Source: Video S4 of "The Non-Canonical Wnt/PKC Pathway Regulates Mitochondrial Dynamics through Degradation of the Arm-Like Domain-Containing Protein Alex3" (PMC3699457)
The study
The authors overexpress Alex3, a mitochondria-targeted protein with Arm-like domains, in cultured human HEK293 cells, and test whether Wnt signalling and the kinase PKC influence Alex3 and the arrangement and movement of mitochondria.

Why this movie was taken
It is one of four live recordings compared in the study (control, Alex3-GFP, Alex3-GFP plus Wnt1, and Alex3-GFP plus Wnt1 with TPA). This is the last condition: HEK293T cells co-transfected with Alex3-GFP and Wnt1 (4:1 DNA ratio) and treated with TPA, a PKC activator (1 µM, added 19 h after transfection according to the general methods; filming at about 24 h). Green is taken to be Alex3-GFP, which marks mitochondria; the file has no channel label. Single panel. Confocal, 63x objective, stacks of 5 images every 6 s; the recording lasts 7.5 min (75 frames). No clock or scale bar is printed in the frames shown.

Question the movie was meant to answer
How are the mitochondria arranged in these cells, and how much do they move or change shape during the recording?

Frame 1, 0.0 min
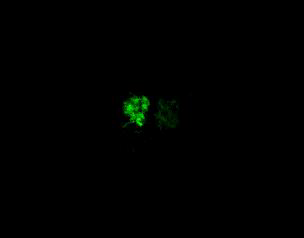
Mitochondria in these human kidney-derived cells normally form a network of threads and grains that motor proteins haul along microtubules, while fusion and fission remodel it. Alex3 is a mitochondria-targeted protein; in other work it associates with the Miro/Trak2 adaptors that couple mitochondria to motors, and its overexpression can gather mitochondria into clumps. Here Wnt1, a secreted signal, is co-expressed, and TPA, a diacylglycerol mimic, directly activates PKC. The experiment asks whether this combination changes how Alex3-loaded mitochondria are arranged and how freely they move.

At the start, the mitochondria in the strongly expressing cell (or perhaps a few tightly apposed cells) are crowded together: Alex3-GFP fills several dense, merging lobes, separated by dark gaps that exclude mitochondria. One of these may be part of a nucleus, though no nuclear marker confirms it. A neighbouring cell carries far less Alex3-GFP, in a faint, patchier pattern, probably reflecting the uneven uptake of plasmid in transient transfection, although lower protein stability or a different focal depth could also contribute. Individual mitochondria are not resolved in this compressed image, so tight clustering and a dense, overlapping network cannot yet be told apart, and one frame says nothing about movement.

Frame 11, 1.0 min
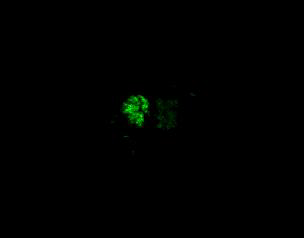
The crowded mitochondria keep their overall arrangement over this minute, while smaller parts of it shift. In the strongly expressing cell, the same Alex3-rich lobes stay in place, with no obvious dispersal into the periphery. The lower lobe, briefly ring-like, becomes more evenly filled, and the gap beside the lobe facing the neighbour narrows and then opens again. This fits mitochondria jostling within a confined mass, although shape changes of the cell or slight focal shifts could look the same.

The clearest movement is at the edge. A thin Alex3-positive thread beside the lower lobe is drawn in toward it over the first half minute, by about a fifth of the mass's width, and is then lost from view. It is probably a peripheral mitochondrion hauled inward along a microtubule, or a fine cell process retracting, but it may simply have left the imaged depth.

The dim neighbour shows only flicker. Beyond its far side, about half its width away, a compact Alex3-positive body appears at about 0.5 min, is brightest at 0.7 and has nearly faded by 1.0, hardly moving. It may be mitochondria in a thin process of the neighbour passing through focus, or a detached fragment. So the clustering is stable but not frozen, and fusion or fission cannot be judged.

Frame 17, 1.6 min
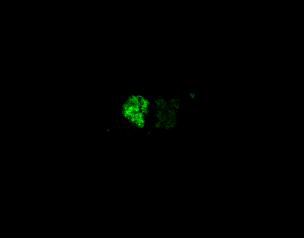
The mitochondrial mass is being reshaped from within while staying clustered. Over about half a minute, the main Alex3-rich lobe and the lower one draw together on the side away from the neighbour. The notch between them fills, mostly after 1.2 min, its Alex3-GFP signal roughly doubling, and the stepped margin becomes a smooth slope tapering to the lower tip. Mitochondria have probably slid locally into the cleft, pulled along microtubules or carried by a change in cell shape. PKC can alter the actin cytoskeleton in other cells, but nothing here tests that, and a slight focal shift could contribute.

The gap beside the lobe facing the neighbour stays open at its top, while its lower part becomes narrower and patchier. This makes it less likely to be part of a nucleus and more likely a cleft between mitochondrial groups or cell lobes. Outside the lower lobe, a faint Alex3-positive body shows at 1.1-1.5 min, shifts slightly toward the mass and fades without reaching it, possibly part of a thin process crossing the imaged depth. No thread clearly leaves the mass, so the rearrangement is short-range, with no outward dispersal.

The compact body beyond the neighbour returns at about 1.4 min, close to where it was lost, so it more likely passed in and out of focus than vanished. The neighbour's weak pattern shows no directed change.

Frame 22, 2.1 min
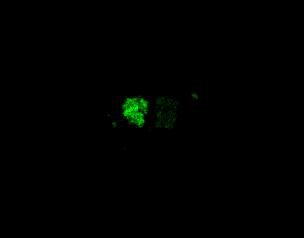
The mitochondrial mass is closing up internally while its outer limits barely change. In the strongly expressing cell, the cleft that separated the neighbour-facing lobe fills along its upper part between 1.6 and 1.8 min, briefly leaving a small mitochondria-free hole. That hole then largely disappears, and by 2.1 min only an indentation open toward the neighbour remains. A gap that reshapes within seconds supports the earlier reading of a cleft between mitochondrial groups rather than a nucleus. The main lobe's Alex3-GFP also brightens by about a fifth while the neighbour-facing lobe dims slightly. More mitochondria may have crowded into the main lobe at this depth, by motor-driven or passive jostling, although a focal change or a thickening cell would look similar.

The tapered lower lobe stays put, and no group of mitochondria leaves the mass. A faint body shows again outside the lower lobe from about 1.9 min and shifts slightly along it; no track links it to the cluster, so it is not evidence of outward transport.

The compact body beyond the dim neighbour now stays in view and steady. In the neighbour itself, a darker line begins to divide an upper group of mitochondria from the rest.

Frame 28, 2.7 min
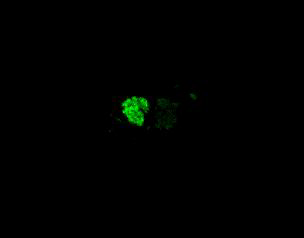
The mitochondrial groups in the strongly expressing cell are shifting against each other rather than merging for good. The cleft beside the neighbour-facing lobe reopens upward by 2.3 min, almost cutting the lobe off. It then bridges over at the top, leaving a pocket that opens toward the neighbour by 2.7 min. So the closure described at 2.1 min was temporary. Reversible gaps suggest loosely packed groups or cell lobes jostling in place, although a focal wobble could contribute. The main lobe keeps gaining Alex3-GFP signal, which again fits crowding or thickening there.

The clearest directed movement is outside the mass. A faint Alex3-positive body near the lower lobe moves toward it by roughly a quarter of the mass's width, mostly before about 2.4 min. It then slows, looks thinner, and has not joined the mass by 2.7 min. It may be a mitochondrion hauled inward within an unseen thin process, or the process itself retracting, but a drifting fragment remains possible. Nothing is seen leaving the mass, so clustering persists.

The dim neighbour is also reorganizing: its upper group of mitochondria becomes brighter and its lower part weaker, with a dark line between them. Mitochondria may be gathering in that upper group, or the two parts may lie at different depths.

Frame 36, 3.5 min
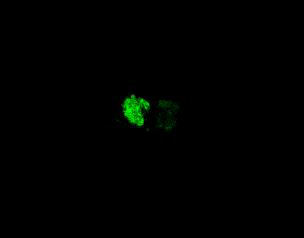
The Alex3-loaded mitochondria stay clustered, but the group facing the neighbour is becoming more separate. Its cleft lengthens and widens from about 3.0 min. By 3.5 min the lobe has thinned to a narrow arm, joined to the main mass mainly at its top. This repeats the earlier opening and closing, and goes further. Mitochondria have probably shifted locally out of the cleft and the lobe, or the cell's own lobes are changing shape. Loss of part of the lobe from the imaged depth would look similar. The rest of the mass is now much brighter: since 1.0 min its total Alex3-GFP has risen by about a third, while the neighbour's has stayed level, so mitochondria have probably crowded, or the cell thickened, into the imaged depth.

At the top of the mass, a small bump stands out progressively after about 3.1 min and is a distinct knob by 3.5 min. It may be a few mitochondria pushed into a small protrusion or bleb, but it remains attached, so it is not dispersal.

The faint body near the lower lobe holds its place, looks like a short streak at 3.3 min and dims, without visibly joining the mass.

In the dim neighbour, the upper group of mitochondria becomes a compact band, nearly twice as bright in its middle as at the start, above a dark line. The body beyond the neighbour fades from about 2.9 min; only a faint trace, slightly nearer, shows at 3.3 min.

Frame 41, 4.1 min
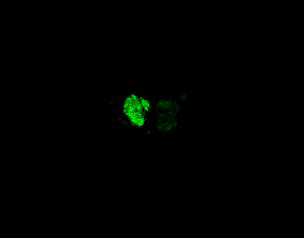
The neighbour-facing group of mitochondria is now almost cut off from the main mass, but along a different line. At 3.6-3.8 min the strongly expressing cell's lobe is still joined to the mass near its top, and by 3.9 min the bridge is broad and the cleft short. By 4.1 min a narrow slit runs almost the whole length between them, while the lobe has become compact instead of arm-like and has hardly moved away. The separation thus advances and reverses within seconds, as expected of loosely attached groups or cell lobes jostling; a focal shift could also hide a thin bridge.

The top knob persists without detaching, more like a stable small protrusion than a cluster leaving. Outside the mass, a short faint streak beside the lower lobe shows at 3.6-3.9 min and then dims, while a separate speck drifts slightly away from the tip. Neither is seen leaving or joining the mass.

In the dim neighbour, the bright upper band persists, and faint signal now extends a little past its former lower end. Beyond its far side, a compact body is visible again at 4.0-4.1 min, closer to the neighbour by about half the neighbour's width than at 2.0 min. If it is the same body, mitochondria in a thin process are probably being drawn in, though it was nearly invisible in between.

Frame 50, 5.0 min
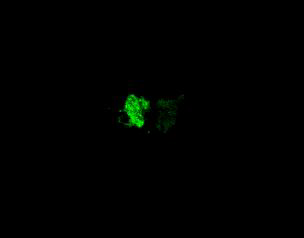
The mitochondrial mass stays clustered, but thin Alex3-positive threads now appear just outside it. Beside the lower lobe, only faint haze and a short streak are present until 4.5 min. A curved thread shows at 4.7 min, and by 5.0 min a bent thread reaches the lobe's base, partly framing a dark space. Its outer part shows as early as the part near the mass, so it does not visibly grow out from the cluster. Probably a thin cell process or edge carrying a few mitochondria has come into focus or brightened. The earlier streaks kept to this same place, so they may have been the same structure, making a drifting fragment less likely.

The mass also slims after about 4.5 min as its margin on this side draws inward, and the top knob blends into a rounded dome, so it was a passing bulge. The neighbour-facing lobe rejoins through an upper bridge by 5.0 min, another reversal of its separation. Mitochondria, or the cell's own lobes, are still shifting locally, without clear dispersal.

The dim neighbour keeps its bright upper band. The compact body beyond it holds still until about 4.8 min and then starts to close in on the neighbour's corner, elongated as it does so. This fits mitochondria in a thin process being drawn back toward the cell.

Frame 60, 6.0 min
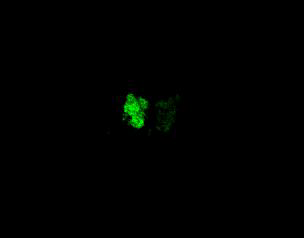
The Alex3-positive threads beside the lower lobe form a loop of mitochondria around a mitochondria-free space, and that loop contracts toward the mass. At 5.2-5.7 min it joins the mass above and below the space, though the lower limb drops out briefly. Its outer side moves inward unevenly, by about a seventh of the mass's width overall, most clearly around 5.2-5.5 and after 5.8 min. The lower limb breaks up around 5.8 min, leaving a short beaded remnant close to the mass by 6.0 min. The loop probably consists of mitochondria along a thin cell margin being drawn in, or carried inward on microtubules, though loss of focus could explain the missing limb. This favours an attached structure over a drifting fragment.

The mass itself becomes more lobed: its top narrows into a knob again, so this bulge recurs, and by 6.0 min a waist sets off a rounded lower lobe. The neighbour-facing lobe stays attached but dims by about a fifth while the rest of the mass does not, so mitochondria have probably shifted out of it or out of the imaged depth.

The compact body beyond the dim neighbour reaches the neighbour's corner by about 5.2-5.3 min and stays against it. It is the clearest inward movement here, and fits a retracting process that carries mitochondria. Nothing is seen dispersing outward from either cell.

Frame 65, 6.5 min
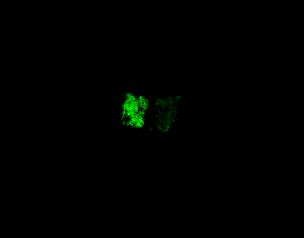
The loop of mitochondria beside the lower lobe is re-forming, so its contraction noted at 6.0 min was at least partly temporary or a loss of focus. The remnant is only scattered Alex3-positive grains until 6.2 min. From 6.3 min the main lobe's margin extends down into a beaded strand, and the lower lobe spreads a short foot toward it. By 6.5 min the two nearly enclose the mitochondria-free space again. Mitochondria have probably shifted along a thin cell margin that was there throughout, though their return to the imaged depth would look the same.

On the opposite side, the neighbour-facing lobe is still bridged to the main lobe at 6.3 min. A slit then opens quickly from the top, leaving at most a narrow join near its base by 6.5 min. The lobe itself barely moves, as in earlier cycles, which again suggests loosely attached groups or cell lobes. The top knob tapers but stays attached. Remodelling remains local, and no mitochondria visibly disperse.

The dim neighbour keeps its upper band, now fading somewhat, and the compact body stays against its corner, so that inward movement has lasted.

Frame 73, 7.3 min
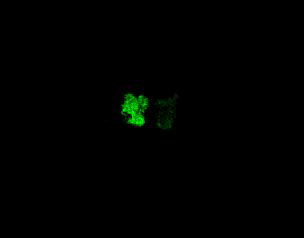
The mitochondria stay clustered as the loop and cleft go through another cycle. Beside the lower lobe, the loop almost closes around its mitochondria-free space at 6.6 min. Its outer side then thins, and after 7.0 min the lower lobe withdraws its foot and rounds up, leaving a waist and a smaller, open notch by 7.3 min. This resembles the earlier contraction, so the re-formed loop was again transient. Mitochondria have probably been drawn in with a thin cell margin or along microtubules, though loss of focus could hide the outer limb.

The slit beside the neighbour-facing lobe is bridged again, leaving a pocket that shrinks to a small hole by 7.0 min and then largely fills, consistent with local jostling.

Over the recording, the Alex3-loaded mass changes shape repeatedly but keeps its main lobes, with no clear dispersal. Fusion and fission remain unresolved, and whether TPA alters mobility can be judged only against the companion movies. The dim neighbour's lower end draws in slightly, little beyond its flicker.

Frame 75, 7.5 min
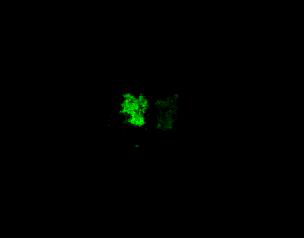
The mitochondria end the recording still clustered, with only small local shifts in these last 12 s. A short Alex3-positive thread, the remaining upper limb of the loop, still overhangs the notch beside the lower lobe at 7.4 min. By 7.5 min it is no longer distinct and only a pointed corner of the main lobe is left. Its mitochondria were probably drawn into the mass, continuing the loop's withdrawal, but loss of focus could explain this as well. The small gap at the base of the neighbour-facing lobe is clearest at 7.4 min and patchier by 7.5 min, within the range of the earlier jostling.

A faint speck appears well away from the cell at 7.4 min and stays there. No path connects it to the mass, so it is more likely debris or a fragment entering focus than an exported mitochondrion. The dim neighbour only flickers. These mitochondria thus remain locally mobile within a persistent cluster; whether TPA contributes cannot be decided from this movie alone.

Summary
Mitochondria in these kidney-derived cells are hauled along microtubules by motors and remodelled by fusion and fission. In other work, Alex3 binds Miro and Trak2, and its excess aggregates mitochondria in HEK293 cells (PMC4776218). Here Alex3-GFP marks a dense, lobed mitochondrial mass in one strongly expressing cell, or a few apposed ones. The mass persists from 0.0 to 7.5 min, but its parts keep shifting. The notch between the main and lower lobes fills by 1.6 min, and total Alex3-GFP in the mass rises by about a third between 1.0 and 3.5 min while the neighbour's stays level. The cleft beside the neighbour-facing lobe nearly closes by 2.1 min, almost isolates the lobe at 4.1 min, then bridges and reopens repeatedly. A knob at the top forms by 3.5 min, blends away and returns by 6.0 min. Beside the lower lobe, a peripheral loop appears at about 5 min, contracts by 6.0, re-forms at 6.5 and withdraws by 7.5 min. In the dim neighbour, an upper group of mitochondria becomes a compact brighter band by 3.5 min, and a body beyond its far side comes in to its corner by about 5.2 min. Mitochondria are probably jostling locally, although changes in cell shape or focus could contribute.

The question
Arrangement is clear at the level of the whole mass: mitochondria in the bright cell stay crowded in a few merging lobes throughout, with no clear dispersal. Movement is short-range and often reversible. After 4 min, only about 4% of the Alex3-GFP area lies more than about a fourteenth of the mass's width outside where it was. In the companion movies, measured the same way, the Alex3-GFP cells are similarly compact and stable (3%), whereas mitochondria form changing networks or threads in control (27%) and Alex3-GFP plus Wnt1 (34%). So this movie looks more like Alex3-GFP alone, but with clefts and lobes that shift more visibly. That would fit TPA countering an effect of Wnt1, but it is one field per condition, control uses a different label, thin threads inflate the measure, and magnifications may differ. Speeds in real units, and shape changes of single mitochondria, cannot be judged.

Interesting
1. The neighbour-facing lobe separates and rejoins repeatedly while barely moving. Its mitochondria could be loosely tethered, or the cell itself could be lobed. I am fairly sure of the cycles but unsure of the cause. A membrane marker with resolved z-stacks would separate these, and photoactivating mitochondria in one lobe would test whether contents exchange.

2. Inward movement stands out at the edges. The loop withdraws, and the body beyond the neighbour moves in by about three quarters of the neighbour's width between 2.0 and 5.2 min, though it is nearly invisible from 3.0 to 4.0 min. Thin processes may be retracting with mitochondria inside, or retrograde transport may dominate. My confidence is moderate for the body's approach and low for the cause. Tubulin and membrane labels, with nocodazole or actomyosin inhibitors, would help.

3. The dim neighbour has no comparable dense mass, yet its upper group of mitochondria condenses during the movie. Clustering may depend on Alex3 dose, or Wnt1 may have lowered its Alex3. This is tentative, because weak signal and compression could hide clusters. An Alex3-independent mitochondrial dye and a Wnt1 co-expression marker, scored against Alex3-GFP level across many cells, would test it.

